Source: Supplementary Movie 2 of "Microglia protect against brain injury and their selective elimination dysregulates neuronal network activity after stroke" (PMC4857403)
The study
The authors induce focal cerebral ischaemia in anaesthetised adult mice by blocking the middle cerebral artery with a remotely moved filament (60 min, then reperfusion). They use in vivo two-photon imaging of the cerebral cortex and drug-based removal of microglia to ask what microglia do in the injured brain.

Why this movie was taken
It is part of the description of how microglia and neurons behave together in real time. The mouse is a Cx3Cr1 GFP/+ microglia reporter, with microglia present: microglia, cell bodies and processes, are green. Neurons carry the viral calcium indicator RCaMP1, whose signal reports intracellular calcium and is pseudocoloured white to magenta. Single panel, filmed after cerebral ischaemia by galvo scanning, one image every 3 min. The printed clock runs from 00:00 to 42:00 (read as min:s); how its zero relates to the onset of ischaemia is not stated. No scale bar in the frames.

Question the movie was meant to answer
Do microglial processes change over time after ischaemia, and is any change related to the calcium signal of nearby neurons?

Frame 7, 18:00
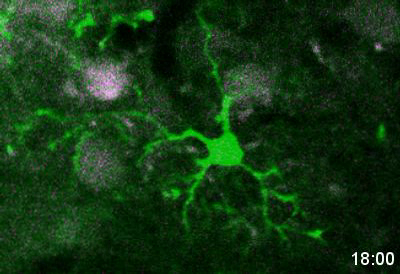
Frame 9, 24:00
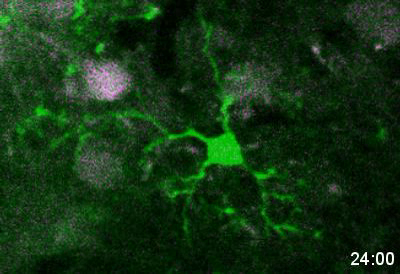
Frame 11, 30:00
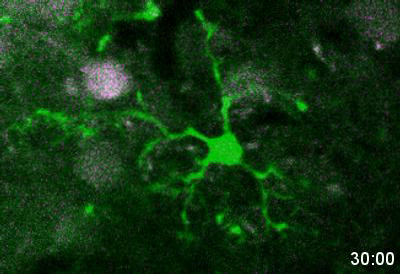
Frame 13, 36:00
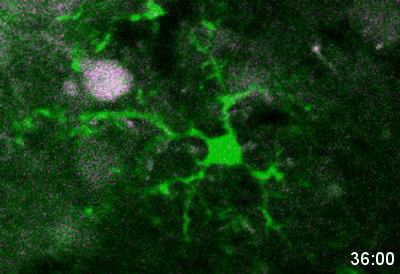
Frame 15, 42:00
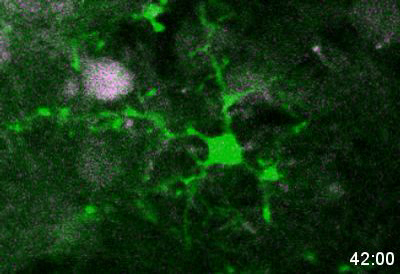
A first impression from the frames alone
A second vessel-like gap opens as another closes, and microglial endings border the new one. Frames: a thin dark slit below the third neuron becomes a clear dark patch by 24:00 and is largest around 36:00-39:00, while the gap near the perivascular GFP structure fills in. The central cell's side branch strengthens along the upper rim of the growing gap (33:00-42:00). Bulbous or thickened GFP endings also appear near its far end at 30:00, 33:00 and 42:00. The notes read this branch as following a neuron without raised calcium. It may instead follow a vessel or perivascular space, which would weaken it as evidence that contact does not require calcium. Established: microglial processes can be drawn to stressed vessels, and perivascular spaces and vessel calibre can change after ischaemia. Inference: one gap widening while another narrows could be local vascular change, but a slow tilt or depth change of the plane would do the same.

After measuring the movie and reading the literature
Dark gap shifts beside microglia; cause undecided, drift likeliest
In one movie a dark vessel-like slit fades at one end and darkens about 26-30 pixels away while two other gaps fill in, which a slow change of imaging depth could explain but does not prove, and microglial tips are no more frequent around the darkened patch than chance would give.

The first reader saw a second vessel-like gap open below the third neuron while another closed, with microglial endings bordering the new one. The grey-level change is real. Neither a true opening nor its cause can be shown from this movie, and the microglial part is not supported.

The patch below neuron 3 darkens about threefold (green 27 to 10). It is not wholly new: a dark slit already lies about 30 pixels to the right in frame 1, and that part fills in. My first thought was one profile sliding as the plane moved. I tested it and it lost: two fixed sites, one fading and one darkening, fit better than one moving spot (SSE 18,810 against 27,400). Both other measured gaps fill, the left one strongly (1002 to 125 pixels), the tall one late and on one of two measures. Four of five landmark windows stay within 1.3 pixels sideways.

A slow depth or tilt change remains the likeliest single cause, at about 55%, by inference. For it: three of three gaps change, some structures appear as the top of neuron 3 fades, and fine texture loses correlation. Against it: the soma hardly changes size, the gaps are not in step after detrending (r=0.29 and -0.47), 10 of 11 red regions simply brighten, and the dark sites look fixed. Real vascular or perivascular change has about 35%. A vessel dye or z-stack would decide; neither exists here, so even the word vessel is inferred. Movie 3 cannot test repetition.

For microglia, GFP around the one new gap is no higher than at random positions (P=0.71) and its rise is ordinary (P=0.44). The test detects GFP gain round the left gap (P=0.002, chosen after viewing) and loss round neuron 2, but not the recruitment at neuron 1 reported in the paper (P=0.45), so its sensitivity is limited. The side branch lies 97-100% over neuron 3's early footprint in three of three late frames and averages 23-26 pixels from the gap. This plane therefore gives no reason to prefer the gap as its target, though overlap does not prove neuronal contact.

The source figures and supplements opened do not mark these gaps; the paper does report microglia near capillaries. The nearest paper opened shows axial shifts mimicking signals in a single plane. What remains is a caution about one movie, not a finding about vessels or microglia.

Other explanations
1) Real local change of vessel or perivascular space (about 35%). For: fixed sites gaining and losing darkness; gaps not in step; constant soma; Fig. 3c stamps this field 80-128 min after onset, when calibre may change. Against: two gaps fill and one darkens without any wall, flow or endfoot marker, and structures elsewhere also change. Not excluded.
2) In-plane deformation or swelling (about 5%). For: neuron 1 half-maximum area 991 -> 1388 px, confounded by its brightening. Against: 4 of 5 windows within 1.3 px.
3) Noise or display scaling (<5%). Against: threefold core darkening with green median 42-47.
MICROGLIA DRAWN TO THE NEW GAP: not supported, 0 of 1 (P=0.71 and 0.44); the first, 15 px test was also negative. The test can detect change: gain round the left gap (0.073 -> 0.164, P=0.002, box chosen after viewing) and loss round neuron 2 (0.076 -> 0.013, lower tail about 0.02). It did not detect the recruitment the paper reports at neuron 1 (P=0.45), so its sensitivity is limited. The branch overlies neuron 3 in 2D; this does not prove contact, and the early neuron-3 mask may include GFP bleed-through.

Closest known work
NEAREST: PMC7318612 (opened): axial shifts of several microns in a single two-photon plane alter structure intensity; dye-filled vessels measure the shift. Same: plane movement can mimic biology. Differs: awake locomotion and synapses, with a measured shift; here the shift is only inferred. Left as new: nothing established, only a possible caution about this one movie.
PMC4857403 (source; opened): microglia contact neurons and capillaries and gather at leaking vessels; no gap dynamics.
PMC8932534 (opened): microglia contact vessels dynamically; motility rises on repeated carotid occlusion; vessels dye-labelled.
PMC8421455 (opened): capillary-associated microglia; microglial removal dilates capillaries; dye-filled vessels.
PMC6594042 (opened): endfoot swelling with arteriolar constriction in spreading depression, cites paravascular closure; penetrating arterioles, minutes.
PMC9057602 (abstract only): pericyte-driven capillary constriction after ischaemia.

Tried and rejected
Sliding of a single dark profile: tested and beaten by a two-site cross-fade, withdrawn. Common staircase across structures: raw correlations are high because all trend; detrended left gap v slit 0.29, left gap v tall gap -0.48, slit v tall gap -0.47, so no synchrony claimed. GFP ring test: negative at 15 px (change percentile 0.52) and at 12 px with wider placements. Neuron-1 ring did not reproduce the reported recruitment (P=0.45; red-bright pixels masked out, one ring only). Movie 3 unusable.

